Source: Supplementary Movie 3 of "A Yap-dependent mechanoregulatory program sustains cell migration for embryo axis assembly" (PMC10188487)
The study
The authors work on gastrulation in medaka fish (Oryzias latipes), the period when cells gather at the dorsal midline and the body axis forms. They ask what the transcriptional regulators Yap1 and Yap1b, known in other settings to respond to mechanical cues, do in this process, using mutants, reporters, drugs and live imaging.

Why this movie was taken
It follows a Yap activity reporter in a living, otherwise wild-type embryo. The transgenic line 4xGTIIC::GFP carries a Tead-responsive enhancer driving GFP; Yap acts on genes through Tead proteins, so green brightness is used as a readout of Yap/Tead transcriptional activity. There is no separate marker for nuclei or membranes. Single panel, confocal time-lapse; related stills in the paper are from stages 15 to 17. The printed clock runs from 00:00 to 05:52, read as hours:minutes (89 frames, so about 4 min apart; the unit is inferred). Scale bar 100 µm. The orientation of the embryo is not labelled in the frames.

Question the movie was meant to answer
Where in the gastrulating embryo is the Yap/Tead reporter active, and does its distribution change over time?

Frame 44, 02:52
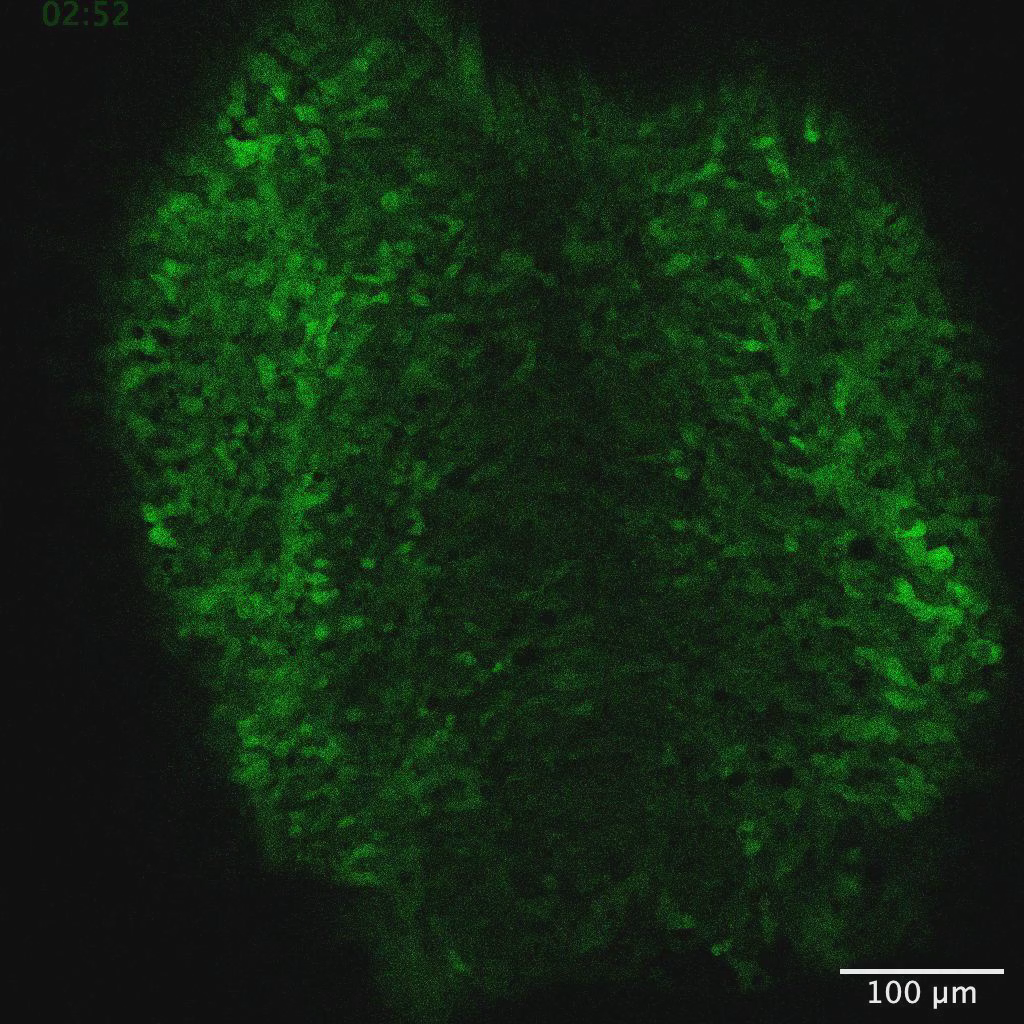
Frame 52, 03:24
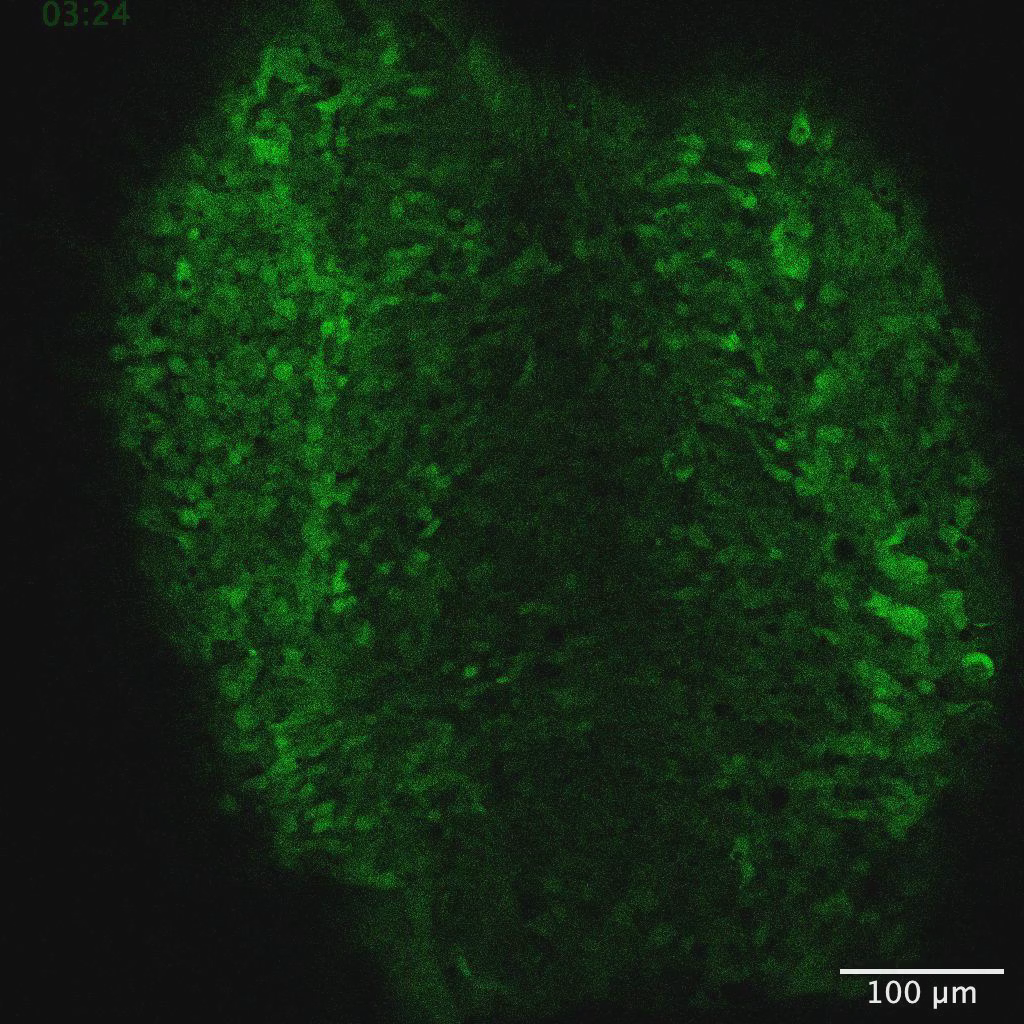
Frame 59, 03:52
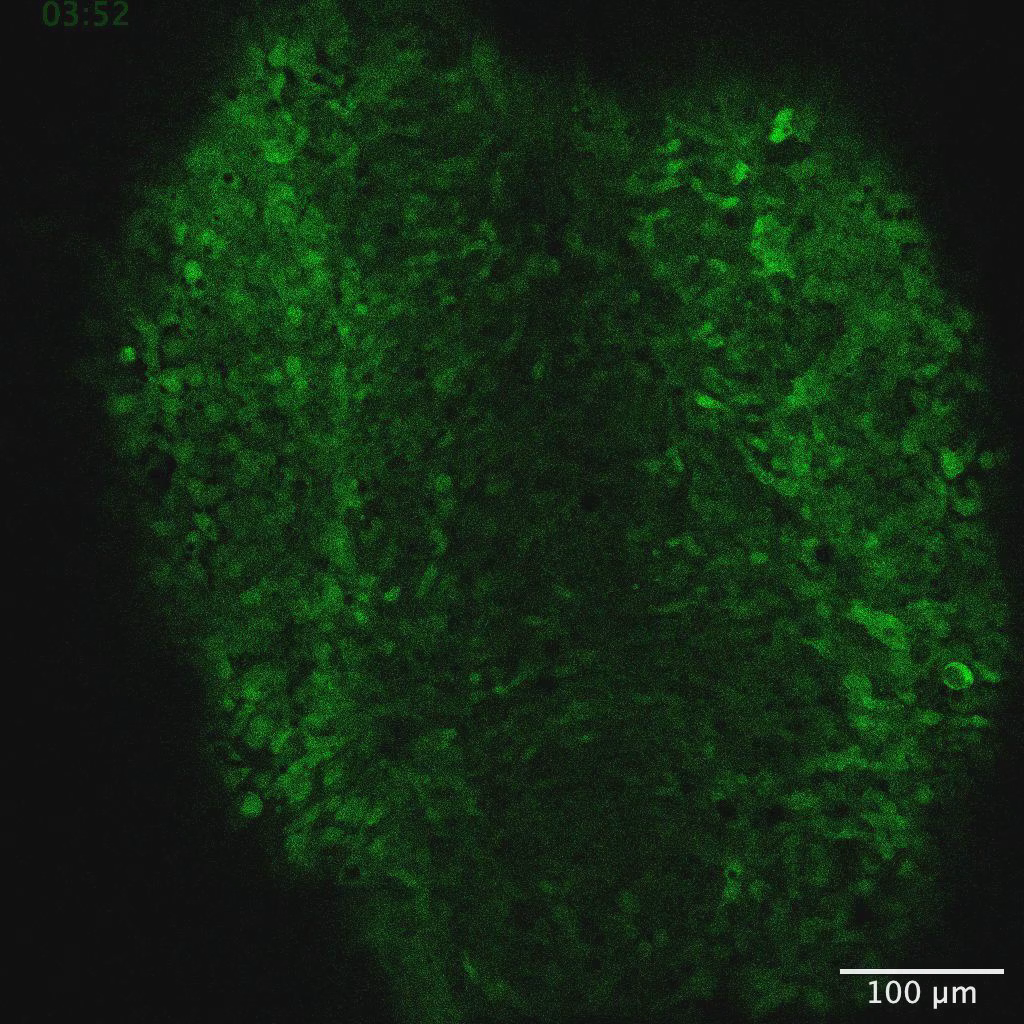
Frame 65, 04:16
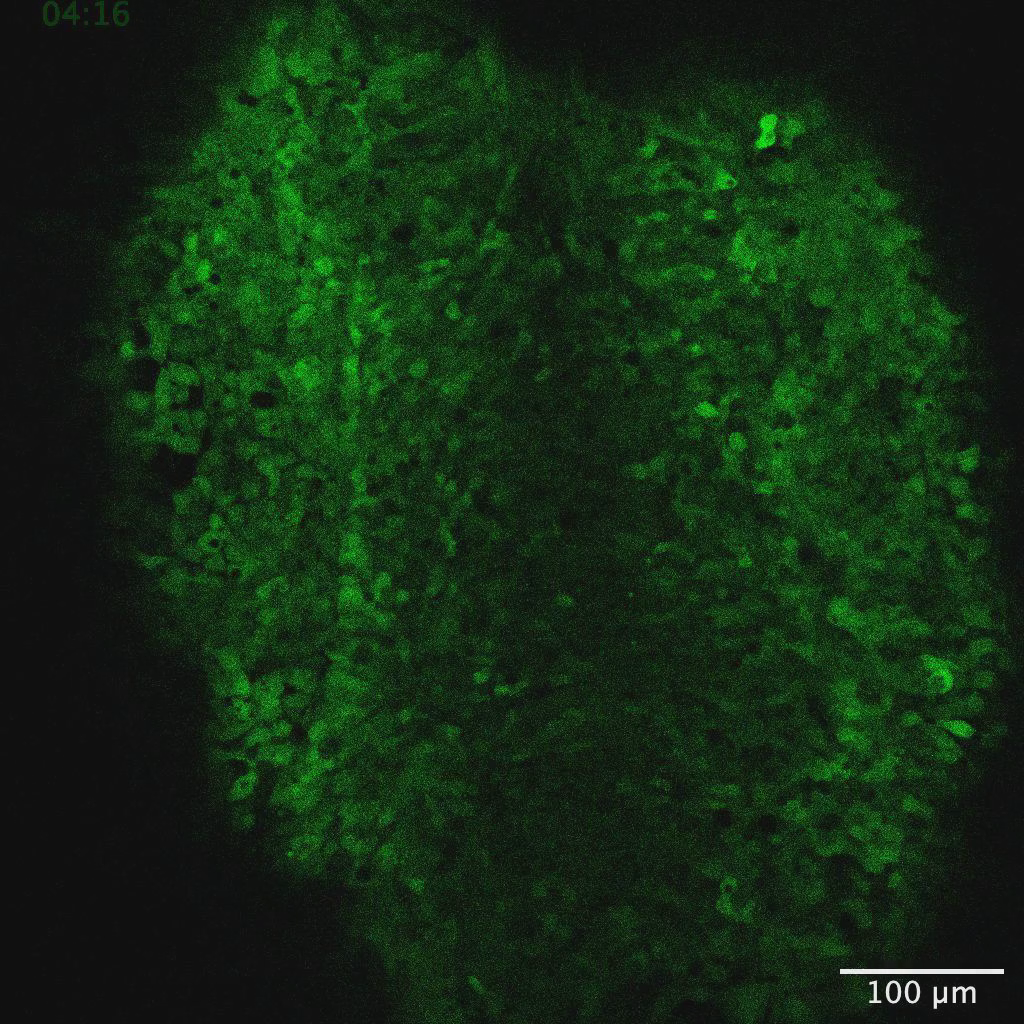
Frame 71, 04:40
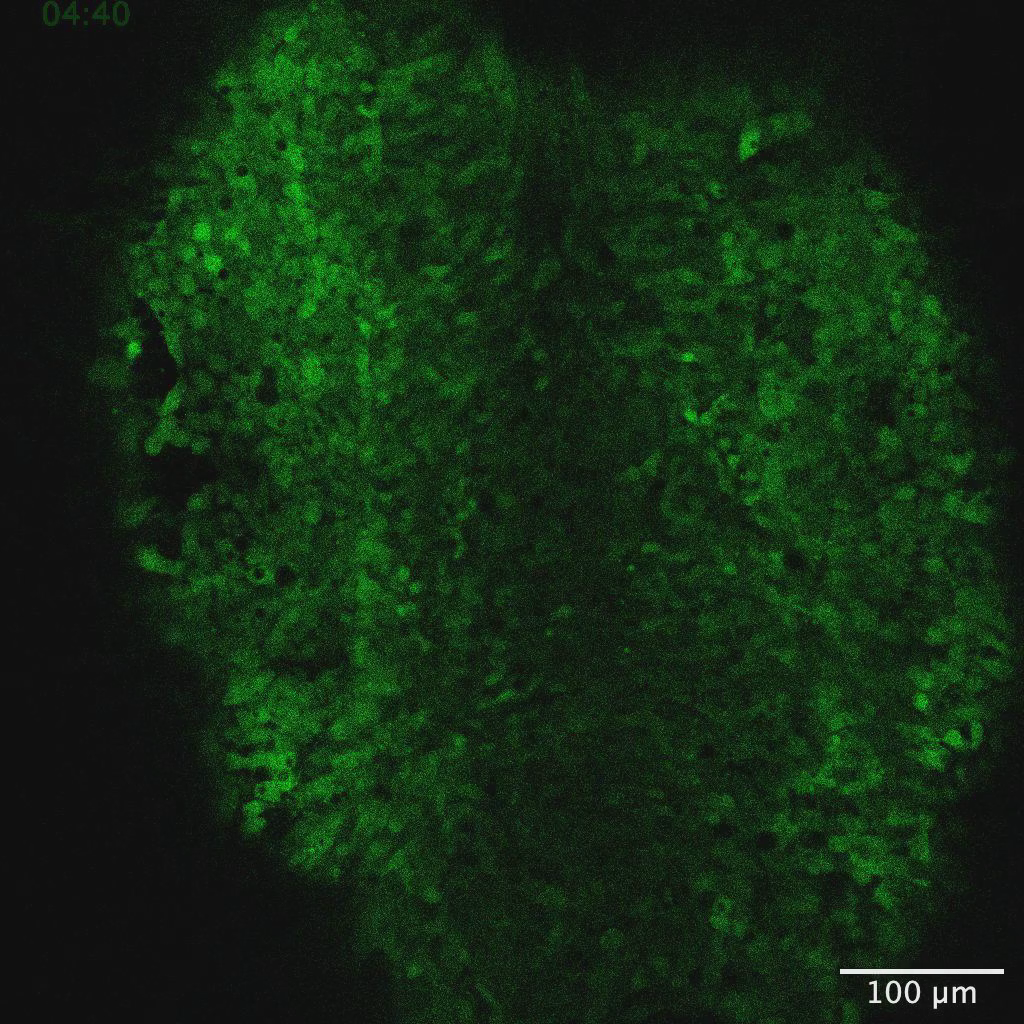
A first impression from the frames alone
A ragged positive band sharpens into a straight, narrow, reporter-rich file along the axis, then breaks up. Seen: the band's irregular inner edge straightens from about 03:00. At 04:16-04:28 it is a nearly straight line about a cell wide and well over 100 µm long, parallel to the axis, with brighter tissue lateral to it and dimmer tissue medial. By 04:48 it is fainter, and later mainly one slender cell marks its upper end. No equally straight line forms on the opposite flank. The notes follow only the band's inward movement. Inference: flank cells may be aligning at a tissue boundary (neural plate edge or paraxial/lateral limit), where tension could raise Yap/Tead output. A fold that stacks GFP along a line, or an oblique cut through one, could look the same.

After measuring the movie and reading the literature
An early bright cell band narrows into line
On one side of one medaka gastrula, a band of strongly Yap/Tead-reporter-positive cells present from the first half hour is carried towards the midline and turned parallel to the body axis by tissue flow, thins for an unknown reason to about one cell wide, then fades, with no gain in signal along it.

During medaka gastrulation, lateral cells converge on the dorsal midline. The first reader saw a ragged edge of the Yap/Tead-positive band sharpen after 03:00 into a straight line, then break up, and wondered whether tension at a boundary raised Yap output there.

Limits first. The line is clear on one of two flanks in the single reporter embryo. Depth, tissue identity and tension cannot be tested here. My first idea, that convergence squeezed the band thin, failed its test.

The line is real. In all five frames tested (65-69) it runs parallel to the axis for 205-278 µm, while the same search at shifted positions finds 44-124 µm. It is about 8-9 µm wide, roughly a cell. The other flank has an inward-moving edge that is oblique, weaker and more broken.

Its history differs from the account given. A kymograph shows one unbroken trace from about frame 5, and stills show a linear band by frames 9-17. What changed was tilt, from about 10 degrees to parallel, and width, from 14.4 to 9.2 µm. Afterwards it mainly fades, with a weak trace to about frame 81.

Texture in the line moves at close to the line's speed, and tissue flow predicts its rotation: 0.179 against 0.180 observed. The same flow predicts no thinning (width ratio 1.08-1.21), yet the width fell to 0.58. Bright cells leaving the band, sorting into a file, or a change of focus or depth could each explain that.

Nothing indicates extra reporter on the line. Peak brightness stays flat while flank tissue brightens, and integrated excess falls from 486 to 308. The sensor lags transcription by at least another hour, so this does not exclude tension, which the paper links to Yap output by drugs.

The paper reports Yap-active cells moving to the midline. Its Fig. 4A stage-17 still shows this line between two arrowheads without comment, and Fig. 4D draws two lateral marcksl1b lines. Fig. 5B-C shows a scattered domain edge at stage 16, without a file. Related papers on neural border Yap in frog, epidermal Yap in fish and YAP with tension in mouse describe no such file in the passages read. No other movie carries the reporter.

Verdict: a real line, wrongly dated; an early Yap-high band, re-oriented by tissue flow, whose thinning is unexplained. Modest interest.

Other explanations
1. Fold, overlap of layers or change of depth (27%). For: narrowing exceeds what in-plane flow gives; fading follows as lateral cavities open; only one flank; fine texture is slightly higher on the line (0.42 against 0.29-0.38 laterally), so focus could contribute. The Methods for the H2B tracking movies describe maximum projection of two sections 10 µm apart; no separate setting for Movie 3 was found in the passages read. Against: it begins as discrete bright cells and travels with tissue for over five hours. Not testable without z.
2. Tension at a boundary raises Yap output locally (10%). For: reporter falls with Blebbistatin and Dasatinib and rises with Calyculin A (Fig. 8C), though the fall with Rockout is not significant (p = 0.08); axis-aligned texture on the line grows from -0.10 to -0.30; narrowing beyond flow could reflect local contraction. Against: no rise in peak or integrated signal. The authors say the sensor lags transcription by at least another hour, so reporter timing is a weak test, and tension was not measured. Tension aligning cells without changing Yap output is not tested.
3. Noise, chance alignment, drift or display scaling (3%). Against: nulls and the continuous trace.
Identity is open: neural plate border, paraxial or lateral limit, or presumptive epidermis.

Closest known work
Nearest: PMC10188487 (source, opened): same movie; positive cells converge, line visible in Fig. 4A, lateral marcksl1b lines drawn in Fig. 4D. Left as new: the line's history (early band, rotated by flow, narrowing more than flow gives, no reporter gain), in one flank.
PMC5773182 (passages): Yap1 and Wwtr1 in zebrafish, and Yap1 in medaka, localise to presumptive epidermis and notochord at 18 somites; a possible identity, but later and no moving line.
PMC3110623 (passages): in Xenopus, Yap with TEAD1 regulates pax3 in the neural plate border, and yap mRNA is reported at lateral neural plate borders; no live line.
PMC10618430 (passages): mouse surface ectoderm tension correlates with nuclear YAP; an F-actin cable runs at the neural border; elongated cell shape is not due to tension anisotropy.
PMC6033906 (passages): zebrafish Yap/Tead reporters; no gastrula line in passages read.

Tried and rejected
Rejected: the line forms from about 03:00 (kymograph). Rejected: narrowing by local convergence, my own first reading. Rejected: a section front sweeping through stationary cells (texture moves with it). Rejected: reporter build-up on the line. Rejected: chance alignment. The wide-angle ridge fit jumped between features on the right flank, so a check is used there; there one right-flank frame (73) exceeded the left. Single-frame tilt fits in a check jumped at frames 9, 25, 29 and 53; the all-frame fit is used. Texture alignment is weak in absolute terms. Movies 1 and 2 show nuclei, or nuclei and actin, with convergence in Movie 2, but no reporter.

